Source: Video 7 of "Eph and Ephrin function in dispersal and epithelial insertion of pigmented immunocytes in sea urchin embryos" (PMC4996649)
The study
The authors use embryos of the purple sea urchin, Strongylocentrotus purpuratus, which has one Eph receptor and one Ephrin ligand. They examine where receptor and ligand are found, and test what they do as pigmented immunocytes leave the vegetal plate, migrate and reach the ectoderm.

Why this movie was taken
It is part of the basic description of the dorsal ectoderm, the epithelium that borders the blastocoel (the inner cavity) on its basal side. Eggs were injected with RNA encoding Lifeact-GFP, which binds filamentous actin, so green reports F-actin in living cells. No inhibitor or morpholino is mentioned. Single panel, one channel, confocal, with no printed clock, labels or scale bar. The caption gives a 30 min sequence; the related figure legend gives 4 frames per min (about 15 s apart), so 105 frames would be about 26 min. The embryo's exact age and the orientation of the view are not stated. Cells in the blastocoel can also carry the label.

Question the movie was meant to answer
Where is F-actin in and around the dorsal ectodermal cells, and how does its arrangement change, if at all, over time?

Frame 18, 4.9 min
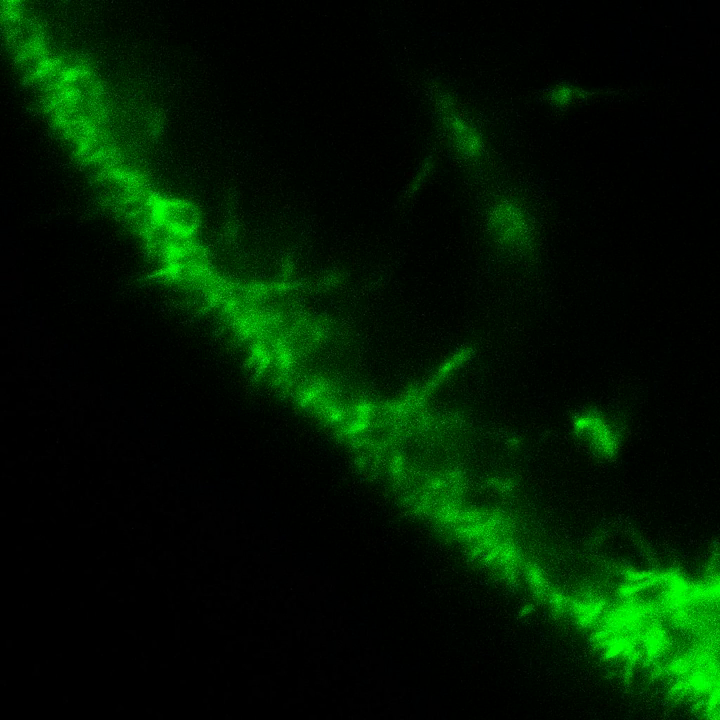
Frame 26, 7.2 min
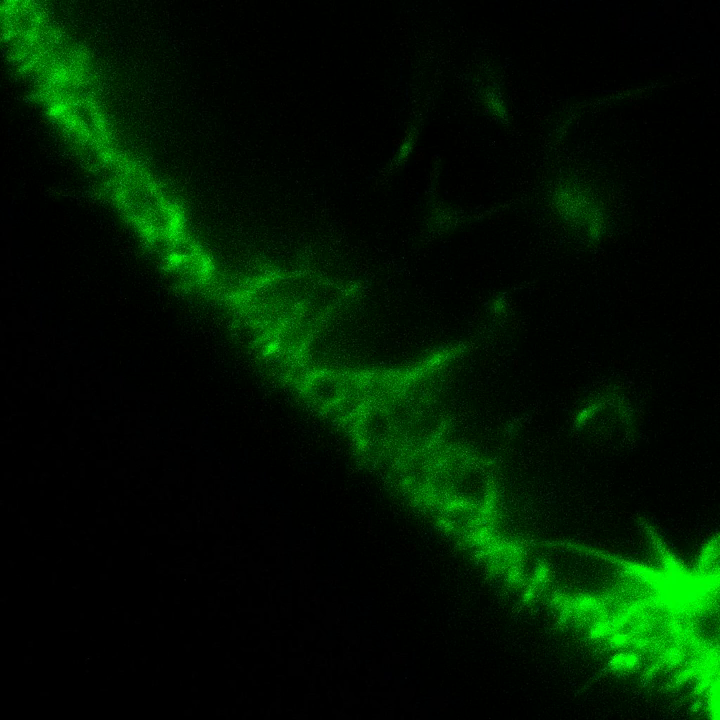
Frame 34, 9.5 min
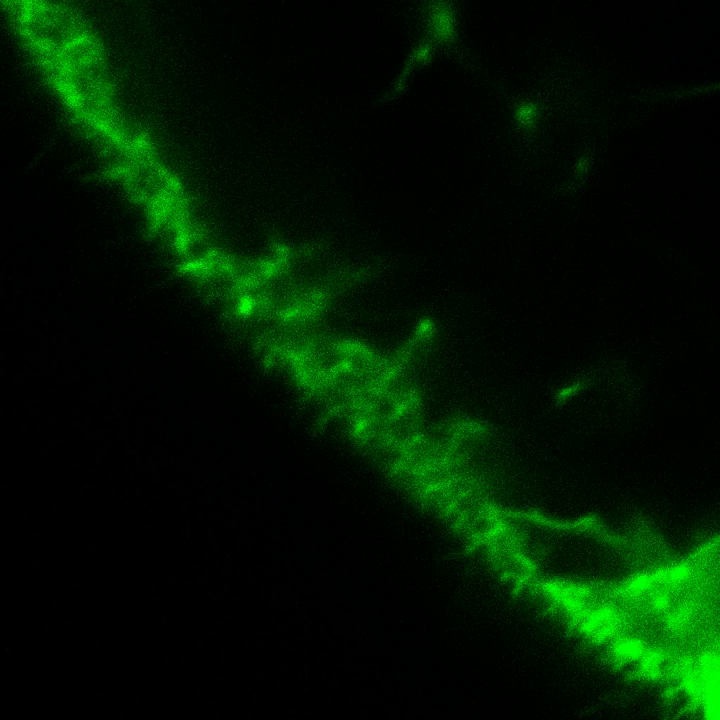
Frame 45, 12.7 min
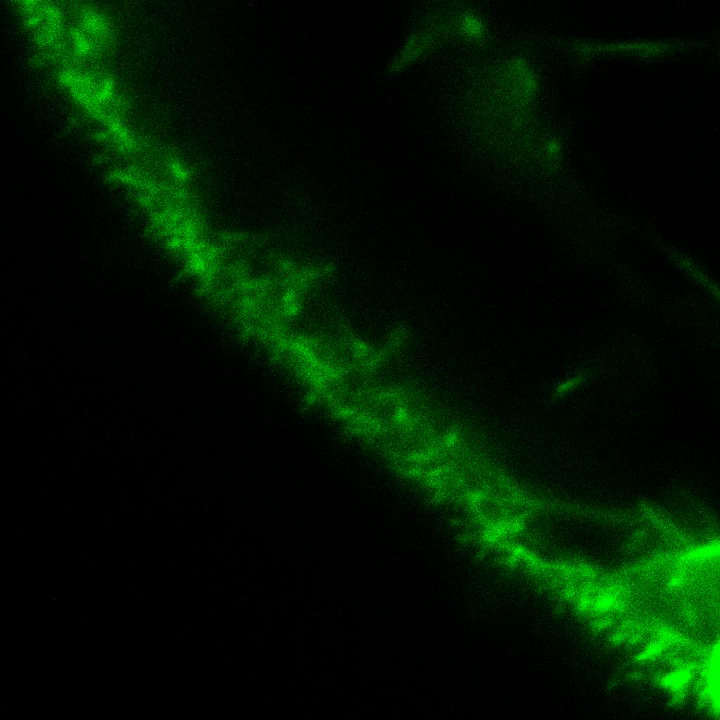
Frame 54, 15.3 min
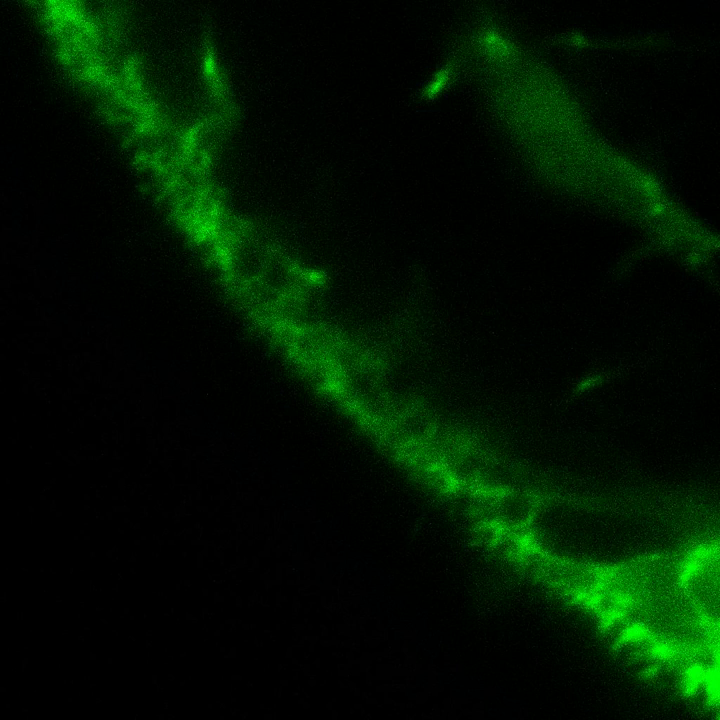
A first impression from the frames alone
A basal filopodium may capture a small body in the blastocoel and draw it back to the ectoderm. Seen: the rod's tip and a separate small spot lie in line at about 7.2 min and meet by 7.5 min. The rod then shortens over about 4-5 min to a stub that usually ends in an F-actin-rich knob (9.2-11.8 min), and the separate spot is no longer seen beyond it. Known: filopodia can pull back adherent particles or cell processes. Inference: the knob could be a captured vesicle, fragment or mesenchymal filopodium tip hauled to the epithelium, which would be a route for exchange between blastocoel cells and dorsal ectoderm. A tip that simply left and re-entered focus, or a collapsing actin tip, would look similar.

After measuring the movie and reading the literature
Captured "particle" may be the filopodium's own tip
In one event, a bright spot that seemed to be caught by a thin cell projection in a sea urchin embryo is more likely the bent projection's own tip, because a faint bridge joins the two (clear in one of the two frames, marginal in the other), but a single optical plane cannot prove it.

What cannot be tested comes first. This film is one optical plane in one colour, so whether the spot and rod are one object in depth cannot be settled; that needs z-stacks or two membrane colours. Everything below concerns one event.

Dorsal ectodermal cells send actin-filled projections into the blastocoel. The first reader saw one rod meet a separate spot and shorten to a knobbed stub, and suggested capture. The sequence is real: a spot in 2 of 105 frames (26, 27), one kinked rod in frame 28, a nearly straight rod in frame 29, then a fall in tip height from 198 to 115 px by frame 44, in 12 of 16 steps, with a plateau at frames 36-39. The in-focus part was already falling before the spot appeared.

Is the spot separate? In frame 27 the gap is clearly bridged: 29-36 grey levels against 14-23 predicted by adding the glow of the spot and of the rod end. In frame 26 it is marginal: 22-24 against 14-23. That goes against my reading, because frame 27 could already be contact. A blur beyond the rod in frame 25 points to the spot's later place, but is weak in numbers.

Is the spot carried to the knob? Frames 28-30 have no compact body at the rod's end (3 of 3); frames 31-32 show broad peaks; the knob is clear at frames 33 and 36. A brighter tip was already present in 3 of 4 profiled frames before the spot.

Two other spots in the film, chosen by eye, are stalked in some frames and look isolated or nearly so in others (2 of 2). A detached-looking tip is therefore a common trap here. In Video 6, by eye, nothing is captured (0 of 1 movie).

One rival deserves mention. In frame 26 only, a faint thread leaves the spot towards a blastocoel cell for about 35 px; it cannot be traced farther.

I hold that the spot is most likely the rod's own tip or a section through it (about 70%), with tip contact about 15%, capture 9%, and crossing or other 6%. Seen: the bridge in frame 27, the kinked rod, the missing end body. Inferred: bending in depth. Untested: any cause of the shortening.

The source paper states that these processes extend and retract; Figure 2M shows this movie without marking the event. The nearest opened paper, PMC8960877, shows Lifeact-labelled filopodia bending and shortening in 3D. Nothing new is shown here. The capture reading is not supported, though not excluded.

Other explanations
1) Tip contact with a process of the blastocoel cell up and right, then release: about 15%. For: a thread leaves the spot in f26 (core 11.9 against 5.8/5.6 for about 35 px; also visible), and the line from spot to that cell exceeds both flanks along 43%; a diffuse glow lies between cell and rod tip in f22-23. Against: 1 frame only; the next segment equals background (6.1 against 4.8/7.4); none in f24, f25 or f27. It may be a side filament of the same process.
2) Capture and hauling of a separate body (first reader): about 9%. For: f26 bridge marginal; knob present later. Against: f25 blur, f28-30 without a compact end body, bright tip before the spot, control spots. Not excluded.
3) Unrelated processes crossing in projection, or other: about 6%. Against: single kinked rod in f28.
Part of the shortening may be the rod leaving the plane; the rod fades in f44-50, and heights before the spot also fall.

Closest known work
Nearest: PMC8960877 (passages opened). Same: Lifeact-labelled filopodia sweep, bend, buckle and shorten in 3D over minutes. Differs: cultured cells and z-stacks, not sea urchin ectoderm.
PMC4996649 (opened): same movie; extension and retraction stated, spot and knob not.
PMC6689027 (opened): filopodia grow and shrink; a retracting one pulls a bead from a trap; cites capture of particles and bacteria. Real bead there, none shown here.
PMC9203819 (opened): Drosophila cytonemes touch at tips, bases or shafts and separate repeatedly; nearest to rival 1, with two colours.
PMC5565369 (opened): cytoneme contact sites in Hedgehog signalling.
PMC9521734 (opened): echinoderm imaging review; no capture found in the passages.
PMC10585809 (search abstract only): macrophage filopodial tip vesicles.
Kress 2007 and Miller 1995: seen only as citations, not opened.
Left as new: nothing shown; only the unproven contact of rival 1.

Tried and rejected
Following the spot before f26: no separate peak found in f22-25, only rod and blur. Following it into the knob: lost in f28-30. Tracing the f26 thread to the cell: lost after about 35 px. My first negative lines for the bridge ran into empty space and were too easy; replaced by the glow-sum model, which weakened f26. Spot counts, 462 in the main movie and 359 in Video 6, mixed several structures and were dropped. Tip heights after about f46 jump between bumps. No speed is claimed, because of drift, focus and 15 s versus 17 s per frame.

